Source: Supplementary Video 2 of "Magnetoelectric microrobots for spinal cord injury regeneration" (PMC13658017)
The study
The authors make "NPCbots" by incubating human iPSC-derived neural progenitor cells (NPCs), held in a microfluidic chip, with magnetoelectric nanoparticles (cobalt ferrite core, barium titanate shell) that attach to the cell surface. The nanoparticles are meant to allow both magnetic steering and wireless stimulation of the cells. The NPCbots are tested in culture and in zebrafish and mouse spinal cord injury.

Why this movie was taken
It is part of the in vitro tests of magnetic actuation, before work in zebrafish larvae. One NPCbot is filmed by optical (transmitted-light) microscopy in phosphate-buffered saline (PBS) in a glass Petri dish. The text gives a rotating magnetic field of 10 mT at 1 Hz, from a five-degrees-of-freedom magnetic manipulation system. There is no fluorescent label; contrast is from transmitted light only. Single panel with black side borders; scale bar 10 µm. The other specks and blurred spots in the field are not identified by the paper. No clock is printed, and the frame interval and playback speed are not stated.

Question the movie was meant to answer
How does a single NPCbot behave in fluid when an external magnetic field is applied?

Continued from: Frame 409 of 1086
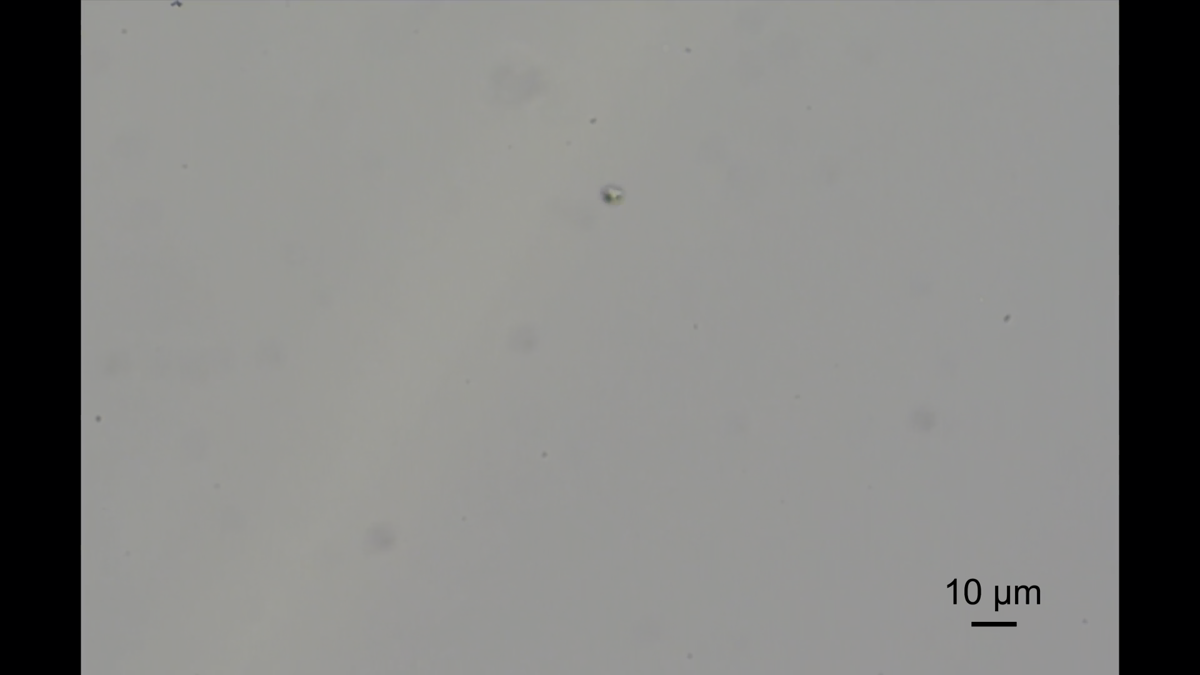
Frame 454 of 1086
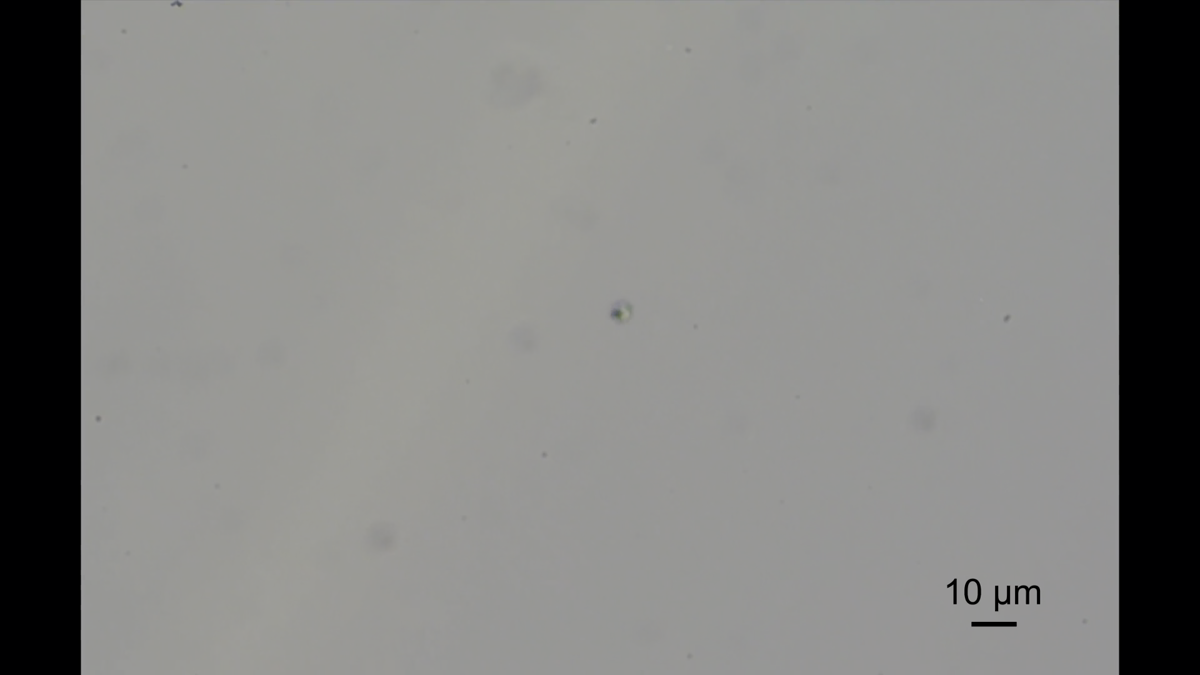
The NPCbot holds its new course, roughly at right angles to the old one, for about 26 µm. It drifts only about 2 µm to one side, so the corner has been completed and the drive axis is again steady.

The main dark patch settles near one flank within a few turns of the corner and then cycles between the leading and trailing halves. The cell is therefore rolling, as expected if the presumed particle cluster sits toward one end of a roll axis reset across the new course.

Nearly identical views return every six frames, about seven turns in all, with an even gain of 3.2 to 3.8 µm per turn. The pace, close to 0.6 µm per frame, is as before the corner. Such regularity suggests that the cell follows the field turn for turn, though only a record of the field could confirm it, and a gradient contribution remains possible.

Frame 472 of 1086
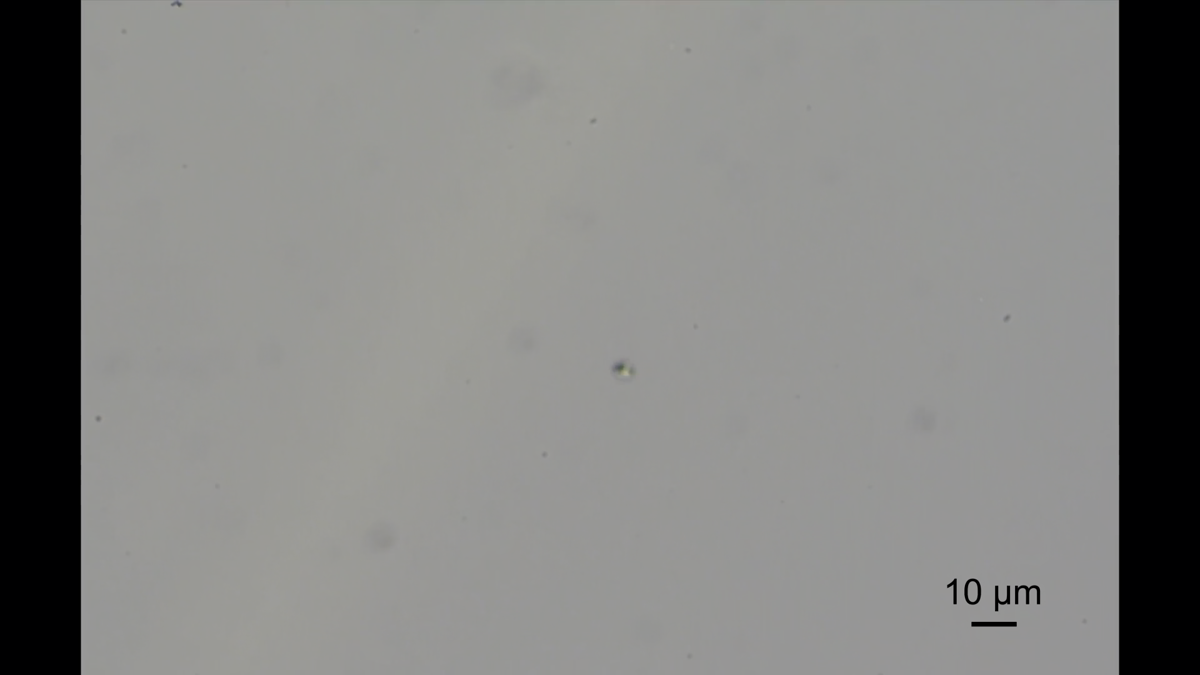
The NPCbot rolls on with slip along the same heading, travelling about 12 µm with almost no sideways drift. The patch, probably a particle cluster, shifts between the leading and trailing halves while staying mostly toward one flank, and each view returns six frames later, so about three turns pass.

One turn gains about 4 µm, roughly a quarter of the no-slip distance and a little more than at the start of this leg. The turn rate has not changed, so the slight quickening probably comes from less slip, for example a smaller gap to the glass, rather than from faster spin.

Within each turn the cell seems to advance faster in two of the three sampled phases than in the third. An uneven particle load or slightly lumpy cell could vary torque or wall drag once per turn, although part of this may be the apparent outline changing as the dark patch moves. A varying drive or gradient contribution remains possible.

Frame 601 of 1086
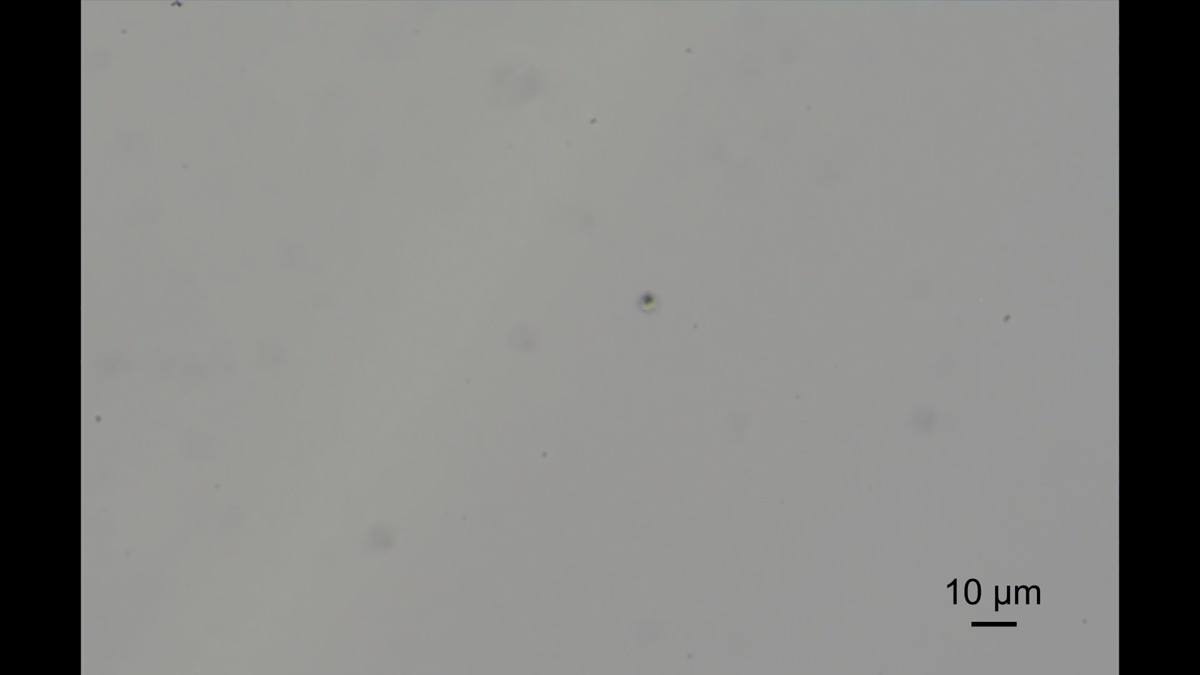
The NPCbot reverses for a second time: it runs about 26 µm along its earlier heading, then backs up for roughly 40 µm, past its starting level. The turnaround is over within about four frames, leaving no room for coasting. This again suits an operator flipping the field's sense of rotation, so the cell needs no biological front or rear to change direction.

The return starts at about 0.53 µm per frame and settles near 0.44, against 0.58 outbound. The cell's appearance repeats every six frames in both directions, so it turns as fast as before and gains less per turn, about 2.6 µm instead of 3.6 or more. Extra slip, or a push opposing this direction, would explain that.

The cell also drifts roughly 5 µm toward the side it was already edging toward. A fixed tilt of the roll axis should flip that drift with the roll, so a small flow, gradient pull or reset axis probably adds to the rolling.

The dark patch stays on its flank through the turnaround, then moves to the middle over about four turns and cycles there between the leading and trailing halves. The body is probably tilting gradually to a new orientation about the reversed axis. The cell stays rounded, and the patch appears to remain attached.

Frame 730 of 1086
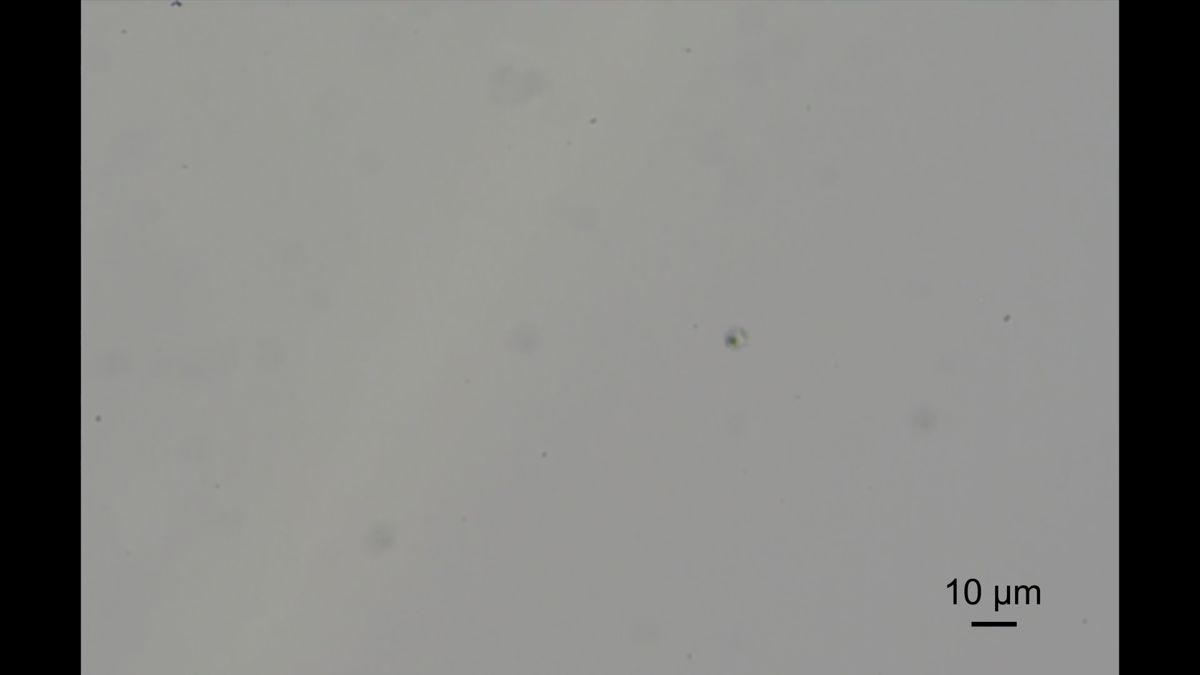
The NPCbot follows a U-shaped course through two right-angle corners, so its heading can be set repeatedly without a fixed biological front. It first extends the backward run by about 21 µm, still drifting to the same side, then travels about 17 µm crosswise and about 30 µm along the opposite heading. The operator probably reset the field's rotation axis twice.

The cell keeps turning about once every six frames, but its body does not hold one orientation to the roll axis. After the second corner the dark patch, presumably a particle cluster, starts on one flank, crosses the middle and settles on the other over about six turns. The torque is probably rotating the cell about one axis while the particle load slowly aligns to it.

Pace changes from about 0.43 µm per frame to 0.53, then 0.65, with negligible sideways drift on the last leg. A uniform steady flow now looks less likely: flow strong enough to explain the faster last leg should have carried the crosswise leg the same way, but that leg edged about 1 µm in the opposite direction. Changes in slip, wall gap, drive or gradient fit better.

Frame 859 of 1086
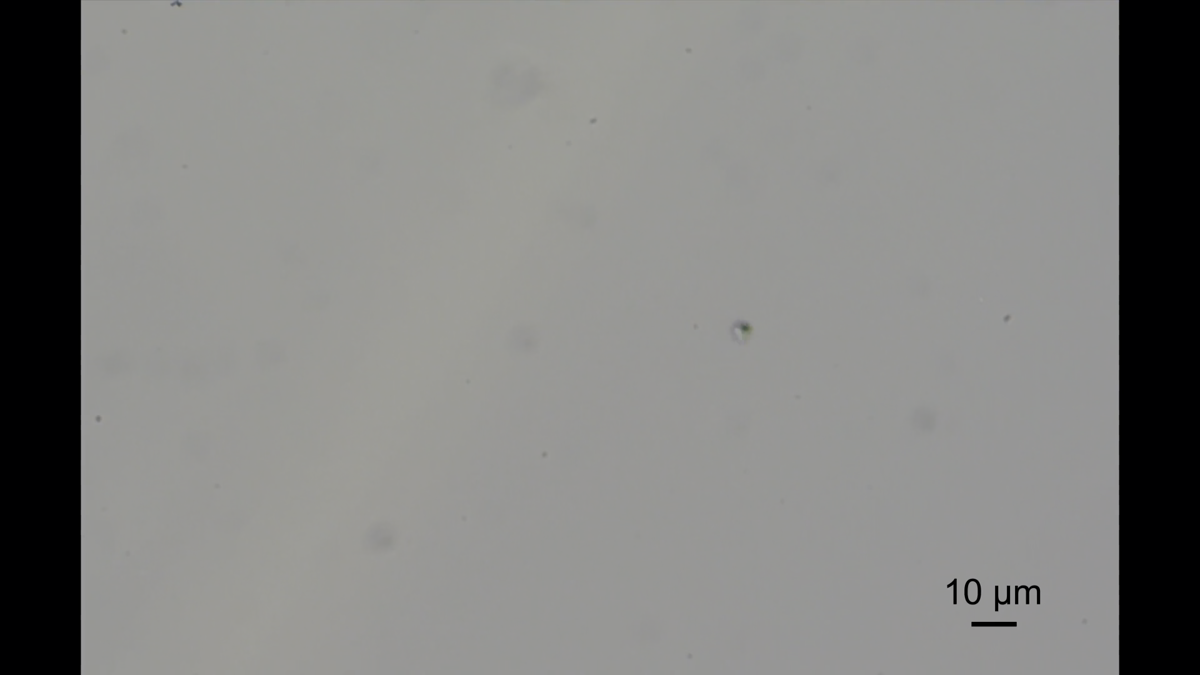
The NPCbot reverses a third time and then turns a corner. It advances about 32 µm, backs up for about 33 µm with a turnaround of only a few frames, then leaves at a right angle and covers 3 µm crosswise.

This reversal is not a simple flip of spin about an unchanged body axis. On the outbound leg the dark patch, probably a particle cluster, cycles steadily on one flank. Within about two frames of the turnaround it is on the opposite flank, and it then works toward the middle over about ten turns. The same roll axis turning backward should leave it on its original flank. A drive vector that jumped at the switch probably swung the cell over before it settled into the reversed roll, although a rapid sweep of the drive axis could do the same.

The six-frame repeat persists in both directions, while the pace falls from about 0.64 to 0.49 µm per frame, much as at the second reversal. The slower return is thus a repeatable directional bias in gain per turn, perhaps from drive or gradient, and not a slower spin.

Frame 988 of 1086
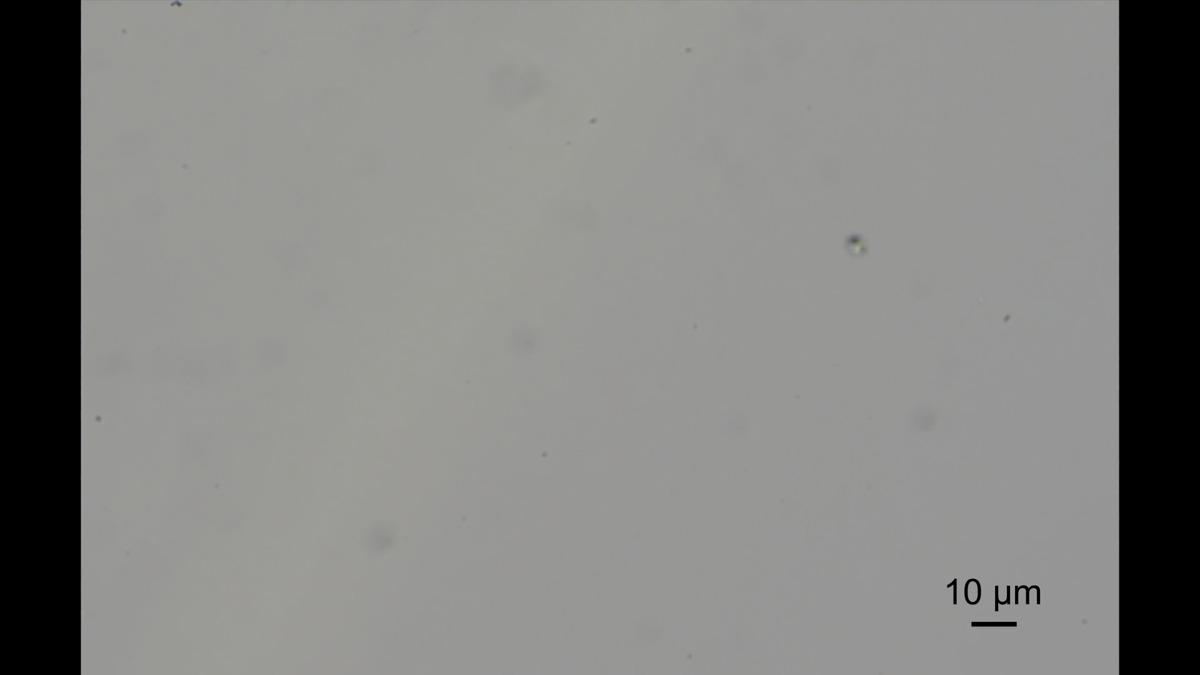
The NPCbot continues crosswise for about 26 µm, turns through a right angle and covers about 29 µm, then reverses and backs up by about 10 µm. It averages about 0.53 µm per frame crosswise and 0.44 after the corner, and it leaves the turnaround faster, at about 0.65. The reversal takes only a few frames, leaving no time for a long pause.

On the crosswise leg the dark patch, probably a particle cluster, cycles between leading and trailing halves every six frames, as expected if the cell rolls across its course. After the corner it hugs one flank for about four turns, then moves toward the middle and cycles from leading to trailing there. As at the second corner, the body seems to need several turns to settle about the new axis.

Because the patch is near the middle when the cell reverses, its side cannot show whether the roll axis simply flipped. It crosses the midline slightly and returns toward its earlier flank within about two turns, still cycling. A gradient pull remains possible.

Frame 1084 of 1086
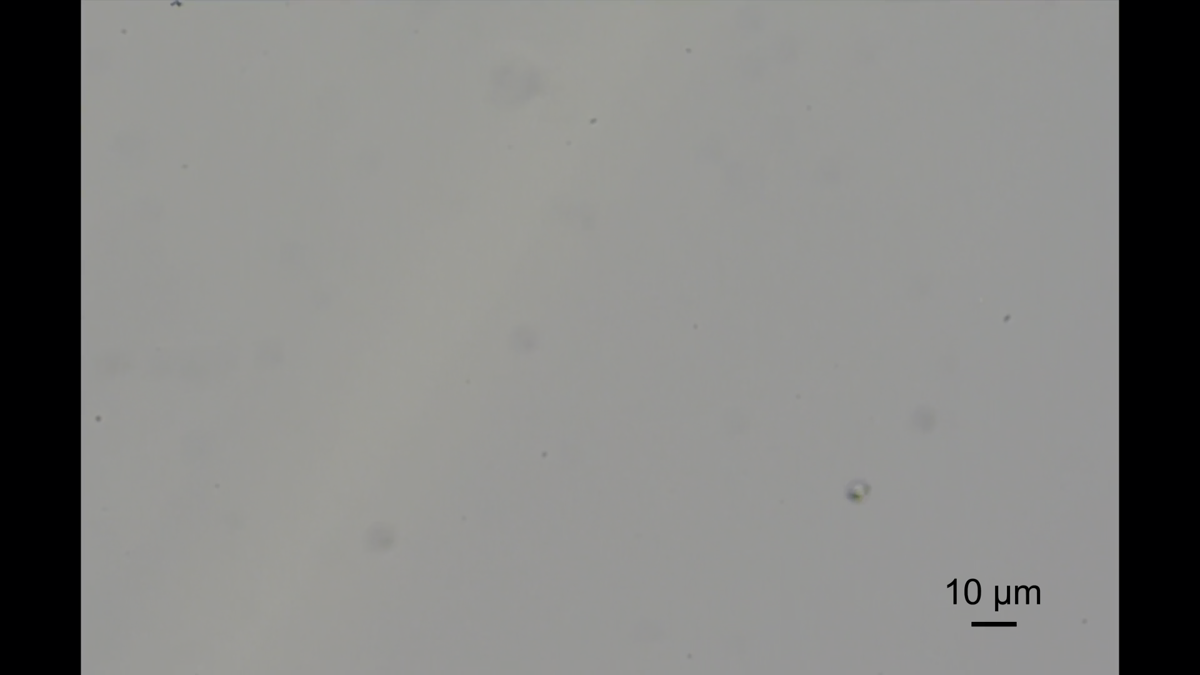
The NPCbot makes one more steady run, continuing the backward leg for about 55 µm with negligible sideways drift, and then stops. It advances at a near-constant 0.66 µm per frame while the dark patch, probably a particle cluster, stays on one flank and cycles between trailing and leading halves every six frames. That gives about 4 µm per turn, a quarter of the no-slip distance, although faster turns could alias to this. All three runs along this heading have been quick and all four opposite ones slow, so the bias goes with direction rather than with reversing.

In the last 14 frames travel ends within a frame or two, with barely 0.5 µm of further drift, and the roll ends with it: the patch no longer cycles and only creeps to a new position. The rotating drive has probably been switched off. Travel that needs the turning argues against steady flow and fits rolling with slip near the glass, though a gradient removed at the same moment would look alike.

The completed course reads as the joined letters E, T and H, with this run retracing and extending the last upright, so the corners and reversals were evidently planned. The progenitor ends rounded with its patch apparently attached; its viability remains untested here.

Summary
The NPCbot pairs a neural progenitor, which cannot swim, with surface-bound nanoparticles whose cobalt ferrite cores feel magnetic torque. A rotating field probably spins the particles and cell together, and drag against nearby glass turns part of that spin into travel. The cell is compact and rounded from frame 55 and is driven along a course of about 550 µm. It turns right-angle corners near frames 77, 139, 257, 315, 406, 651, 683, 850 and 907, and reverses near 193, 517, 781 and 973, each within a few frames and without coasting. The finished course reads as the letters E, T and H joined in one line, which no drift would trace. Travel and rotation then stop together near 1071.

The dark patch, probably a particle cluster, cycles between leading and trailing halves every six frames on every leg, about 170 turns in all unless faster turns alias to this. Pace is mostly 0.4–0.66 µm per frame, so one turn gains about 2.3–4 µm, or 14–25% of the no-slip distance: rolling with much slip. The cell grows no visible processes.

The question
The movie largely answers the question. One NPCbot makes sustained runs, sharp turns and reversals while the surrounding specks stay put, which steady flow or crawling would not explain. Its body turns regularly as it travels (frames 115, 364 and 472), and both motions end together by 1084, so rolling with slip near the glass is the best reading.

The field's direction and timing are not displayed here, so single responses cannot be matched to commands, and reading the final stop as field-off is an inference. In Supplementary Video 3, where a field arrow is displayed, many NPCbots drift together and change course with the arrow, which supports magnetic steering as the cause. A gradient contribution, true speed and synchrony with 1 Hz remain untested. If one six-frame turn is one field cycle, the cell moves at about 2.3–4 µm/s.

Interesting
1. The body is only about 5 µm across, whereas human fetal neural stem/progenitor cells in suspension measured about 14 µm [PMC3184132]. It could be a shrunken or dying cell, a fragment or a scale error. The measurement is fairly sure, the cause unknown. Nuclear, membrane and viability dyes, with a calibrated scale, would test it. The advance per turn as a share of circumference does not depend on the scale.

2. The dark patch persists from frame 55 to 1084, suggesting a clustered load that withstands rolling shear. It could instead be internalized particles or a cell structure. I am confident it is cell-fixed, but less sure it is nanoparticles. After several corners and reversals it takes roughly four to ten turns to settle (for example after 683, 781 and 907), as if the particle load slowly realigns the body to the new axis. Fluorescent particles with confocal imaging, or electron microscopy, would locate it.

3. The turn takes six frames in every direction, yet the gain per turn depends on heading: about 3.6–4 µm on all three runs along one heading and 2.6–3.2 µm on all four against it. Slip, wall gap, a gradient or a tilted dish could explain this; uniform flow fits poorly because crosswise legs do not drift consistently that way. The pattern is firm, the cause a guess. Force formulas for a rotating sphere near a wall [PMC10290129], extrapolated to a vanishing gap, give a ceiling near one fifth of no-slip travel, so the fastest runs may involve contact with the glass or an added pull. High-speed imaging synchronized to the field, at controlled heights and with field-off controls, would test it.

